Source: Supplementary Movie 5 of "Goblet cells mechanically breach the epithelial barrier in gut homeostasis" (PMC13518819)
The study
The authors examine how mucus-producing goblet cells fit among the absorptive enterocytes of the mouse small intestine, and what mechanical forces act on the junctions around them, using tissue imaging, mouse models, organoids, laser cuts and modelling.

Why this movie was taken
It is one of three example laser cuts, each at a different junction class: goblet–enterocyte (G–E), enterocyte–enterocyte next to a goblet cell (E–E1), and enterocyte–enterocyte farther away (E–E2). This one is E–E1. Living intestinal slices from mice with GFP-tagged endogenous non-muscle myosin IIA (NMIIA-GFP) are filmed; the grey signal is NMIIA-GFP, which shows the actomyosin at adherens junctions. Single panel. One image per second for 1 min; the cut (800 nm laser) is made 5 s after the start. No clock or cell labels are printed. The scale bar is stated as 10 µm, but the pixel size in the methods would make it nearer 5 µm, so scale is uncertain.

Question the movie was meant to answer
How do the cut junction and its end vertices behave after the cut, and what does this say about tension there?

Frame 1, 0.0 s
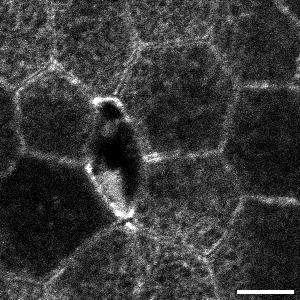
This is the apical surface of living mouse intestinal epithelium, where absorptive enterocytes surround a mucus-secreting goblet cell. Each cell is ringed by an adherens-junction belt in which E-cadherin couples neighbours and non-muscle myosin II pulls on actin. Pulling by all the belts normally balances at the vertices, so a still junction can carry considerable load. NMIIA-GFP shows where motor is present, but not how hard it pulls.

The slender, spindle-shaped cell is almost certainly the goblet cell: its dark interior probably reflects stored mucus excluding myosin-containing cytoplasm, which remains as a brighter pocket toward one end. Its myosin is uneven, concentrated at the two tips and along the half of one flank that borders this pocket, and much weaker along the other half of that flank and the opposite side. The larger, polygonal enterocytes share thinner, mostly straight junctions, several of which end on the goblet cell; one is myosin-rich where it meets the goblet border.

The laser will sever one of these goblet-touching enterocyte–enterocyte junctions. If it was under tension, its end vertices should spring apart; initial recoil speed reports tension relative to drag, not absolute force. For now the network is intact and uncut. The straight junctions are compatible with tension, but a single frame cannot establish it.

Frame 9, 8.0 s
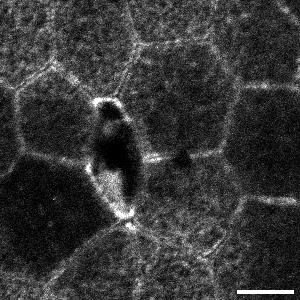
The laser has now hit the enterocyte–enterocyte junction that ends on the goblet cell's flank. From 5 s, NMIIA-GFP is missing from a short stretch midway along it, and the loss spreads a little into the enterocyte below. The myosin belt has lost its signal there, yet the junction hardly responds: the goblet-side and far vertices stay essentially in place through 8 s, the two stubs stay in line, and the gap does not clearly widen. The goblet cell keeps its shape.

If the belt is truly severed, such weak early recoil suggests this junction carried little net tension, or that drag or the surrounding apical cortex held its ends. Bleaching or an incomplete cut could also darken the spot without releasing load, and these frames cannot exclude that. The myosin-rich goblet-side end has not pulled away, so abundant motor here does not translate into obvious retraction. No myosin has yet gathered at the gap, so repair is not visible.

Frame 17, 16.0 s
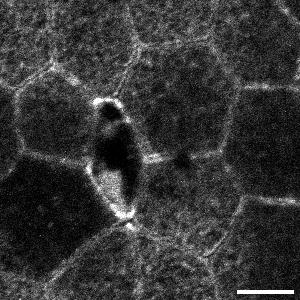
The cut junction has settled into a nearly static state. Eleven seconds after the cut, its goblet-side and far vertices are within about 0.3% of their original spacing, and the NMIIA-GFP gap has not widened. Low net tension, or ends held by the surrounding cortex and neighbouring junctions, fits this well. Heavy drag is not yet excluded: in the paper's example E–E2 cut, the vertices had separated by less than 1% at this stage and crept apart only later, so a slow release could still be hidden. An incomplete cut also remains possible.

The gap stays dark, with no myosin accumulating at its edges. This does not separate bleaching from severing: in fly epidermis, bleached junctional myosin recovers with seconds- and minutes-scale parts and leaves an immobile fraction (PMC10022687), so a bleached but intact belt could still look empty.

The goblet cell keeps its spindle shape and myosin-rich tips, so any load lost here was too small to visibly reshape it. Medial myosin in the enterocyte below forms a fine mesh that keeps the same pattern under the image noise and does not flow toward the cut.

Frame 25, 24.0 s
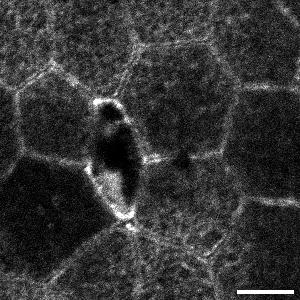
The cut junction stays mechanically quiet. Nineteen seconds after the cut, its goblet-side and far vertices have separated by less than 1%, the two stubs remain aligned, and the NMIIA-GFP gap keeps nearly the same width. This still favours low net tension or ends held by the surrounding cortex, with incomplete severing unresolved. A slow release cannot be dismissed yet, because after the paper's example E–E2 cut the separation builds up over the whole minute instead of in the first seconds.

The enterocytes on either side keep their outlines, so the laser damage has stayed local, with no sign of cell collapse. No myosin cable or ring has formed around the gap. Wound-induced myosin recruitment often takes tens of seconds to minutes elsewhere, so its absence is not yet evidence against injury. Medial myosin in the enterocyte below holds its fine pattern and does not move toward the cut. The goblet cell keeps its spindle shape and bright tips, but NMIIA along its flank facing the cut is beginning to brighten slightly while most of the network slowly fades through bleaching.

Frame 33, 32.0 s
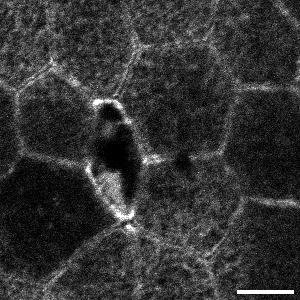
The goblet cell is now the part of the scene that changes: NMIIA along its whole flank facing the cut has become a sharper, brighter line, about 10% above its starting level on the half nearer the upper tip, although the rest of the network has faded. The opposite flank and the uncut enterocyte junctions show no such gain, so the change is local to this border. It could be myosin recruited after the injury, or a slight focus shift along a slanted goblet wall.

The cut junction itself neither opens clearly nor repairs. Twenty-seven seconds after the cut, its vertices are less than 1% farther apart than before, barely beyond the scatter of uncut junctions and partly confounded by the changing goblet border. The stubs stay aligned and the NMIIA-GFP gap is as wide and dark as before, so neither substantial recoil nor contractile closure has occurred.

Several enterocyte junctions, including the one reaching the goblet cell's upper tip, resolve into two parallel myosin lines, probably one belt from each neighbouring cell. The gap lacks signal across the junction's full width, so the laser affected both belts' myosin, though actin or adhesions could still bridge it. Myosin stays concentrated at the goblet-side stub without spreading into the gap, and the medial mesh keeps its pattern, suggesting little exchange or flow on this timescale. Ranking this tension needs the other classes' cuts.

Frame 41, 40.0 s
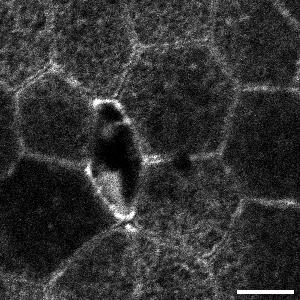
The cut junction remains at mechanical rest 35 s after the cut. Its goblet-side and far vertices are still within 1% of their original spacing, and the NMIIA-GFP gap has not measurably widened or refilled. This adds time but no new junction response, so low net tension or well-anchored ends still fit, with incomplete severing unresolved.

The myosin-rich goblet-side stub consists of two parallel lines, as it did before the cut, probably the belts of the two enterocytes sharing it. The lines keep the same spacing and do not splay apart, suggesting that adhesion holds beside the cut.

At the goblet cell's lower tip, a narrow dark slit separates its myosin cap from a bright spot just outside, probably in an adjoining enterocyte. Myosin may therefore be enriched on both sides of that contact, and this arrangement stays stable. The brighter NMIIA line along the flank facing the cut persists. Medial myosin in the enterocyte below the cut keeps the same mesh pattern, so its filaments are probably held in a slowly exchanging cortex, and none stream toward the gap.

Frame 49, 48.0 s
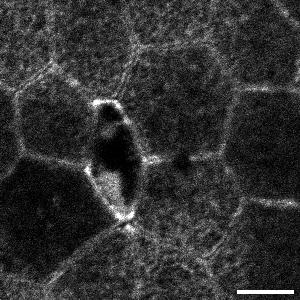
The cut junction is still at rest 43 s after the cut. Its goblet-side and far vertices stay within 1% of their original spacing, the stubs stay aligned, and the NMIIA-GFP gap neither widens nor refills, so neither progressive recoil nor contractile closure is under way. This extends the case for low net tension or well-anchored ends, or for a belt that was not fully severed.

The persistence of the dark patch where it reaches into the enterocyte below adds a clue. Myosin there would be expected to refill within seconds if it were freely diffusing, yet the patch keeps its edges and stays almost empty. The lost pool was therefore probably bound in cortical filaments, or the cortex there is damaged. The undamaged medial mesh in the same cell also holds its pattern throughout, which suggests that apical myosin exchanges slowly here in general. Bleached but intact filaments would then stay dark for just as long, so the patch does not favour real injury over bleaching.

The goblet cell keeps its spindle shape and myosin-rich tips, with the stronger NMIIA line along its facing flank maintained, and the neighbouring enterocytes keep their outlines.

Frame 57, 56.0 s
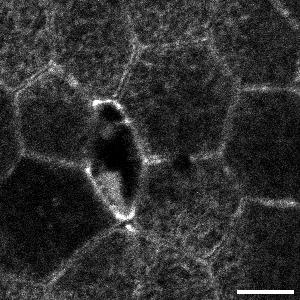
The cut junction is still at rest 51 s after the cut. Its goblet-side and far vertices are within 1% of their original spacing, the stubs stay in line, and NMIIA-GFP has neither refilled the gap nor formed a cable around it. Over nearly the whole recording, the cell network shows no substantial recoil or closure.

The enterocyte below the cut suggests one reason its ends could be held. Its border with the next enterocyte, running from the goblet cell's lower tip, persists as a thin double line, but stands only modestly above the medial apical signal on either side. Myosin here is therefore not confined to the belts. Enterocytes have a terminal web spanning their apical cortex under the brush border (PMC7341751), which could share load with the junction and anchor its vertices after a belt is cut. That remains a guess alongside low net tension and incomplete severing.

The goblet cell keeps its spindle shape and myosin-rich tips, and the NMIIA line along its flank facing the cut remains stronger than before the cut, so its form does not visibly depend on this stretch of junction within a minute.

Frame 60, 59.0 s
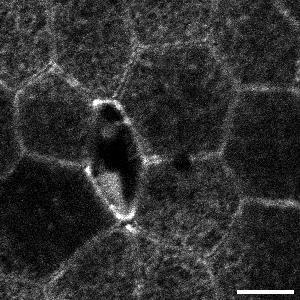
The cut junction ends the recording much as it has been since just after the cut: 54 s on, its goblet-side and far vertices are within 1% of their original spacing, the stubs remain aligned, and the NMIIA-GFP gap is neither wider nor refilled. One-second sampling could blur a fast recoil, but a real release should leave the vertices displaced. In the paper's example E–E2 cut, the vertices creep about 5% apart in the same time, so a comparable release would have been seen here. Low net tension along this E–E1 junction is one simple reading, even though myosin is plentiful at its goblet end.

Incomplete severing is the main rival. Neither enterocyte beside this cut loses more medial NMIIA-GFP than uncut cells do, whereas both cells beside the E–E2 cut lose about a third, so the two injuries may not be equal. Anchoring by the surrounding cortex could also hold the ends, and one cut cannot rank the junction classes.

The goblet cell stays intact, with the stronger NMIIA line still along its facing flank. At its upper tip, a thin myosin-containing strand still separates a small dark pocket from the main dark interior, probably cytoplasm between mucin stores. Neither compartment visibly empties, so the nearby cut triggered no obvious mucus release within a minute.

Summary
In the villus epithelium, adherens junctions link absorptive enterocytes to one another and to a goblet cell, and actomyosin belts pull along these junctions. At rest the pulls balance at the vertices, so cutting one junction should move its ends apart if it carries net tension. Before the cut (0 s), the spindle-shaped goblet cell has NMIIA concentrated at its tips and along half of one flank, with a dark interior that is probably mucus. The target enterocyte–enterocyte junction meets its opposite flank at a myosin-rich end. The laser at 5 s removed NMIIA-GFP from about a fifth of the junction, near its middle, and a little of the enterocyte below. From 8 to 59 s the end vertices stayed within 1% of their original spacing, apart from a slight drift shared by the tissue. The stubs stayed aligned, and the gap neither widened, refilled nor gained a myosin ring. The medial myosin mesh kept the same fine pattern throughout, and the goblet cell kept its shape. The one progressive change was a brightening of NMIIA along the goblet flank facing the cut from about 20 s. The network therefore absorbed this local injury almost without rearrangement.

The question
The movie answers partly. The vertices show no recoil in the first 10 s after the cut. They end less than 1% farther apart, a change that appears between about 15 and 28 s, only slightly exceeds the scatter of uncut junctions and coincides with the changing goblet border. The same tracking finds about 5% separation, building slowly, after the paper's example E–E2 cut, and about 2% after the G–E cut. This example therefore released least, which fits low net tension along this E–E1 junction despite abundant myosin at its goblet end. What this says about tension is less certain. Anchoring by the surrounding cortex or terminal web could hold the ends, and a laser too weak to sever can bleach the signal alone (PMC10366990). Both enterocytes beside the E–E2 cut lose about a third of their medial NMIIA-GFP, whereas those beside this cut fade no more than uncut cells, so the injuries may differ. One-second sampling also cannot give a reliable initial recoil speed, and one example per class cannot rank them.

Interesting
First, neighbouring enterocytes differ sharply in medial NMIIA, with steps at shared borders throughout. This could reflect different apical contractility or maturation, but also cell height relative to the focal plane. The difference is clear, its cause uncertain. Z-stacks with phospho-myosin and F-actin staining would test this.

Second, the gap stays dark through 59 s, and the medial myosin mesh around it hardly changes pattern in a minute. NMIIA is probably held in slowly exchanging filaments throughout this apical cortex, so a bleached belt would stay as dark as a severed one. I am sure of the persistence, not of damage. Low-power bleaching of a matched junction, plus actin and E-cadherin imaging after cutting, would separate these.

Third, the goblet cell's flank facing the cut gains NMIIA: its upper half ends roughly a quarter brighter than at the start relative to the fading of the field, while the opposite flank gains nothing. The goblet caps gain only a little. I am sure of the brightening, not its cause: recruitment after injury or a slight focus shift along a slanted wall could both produce it. Z-stack quantification in cut and uncut controls would test it.

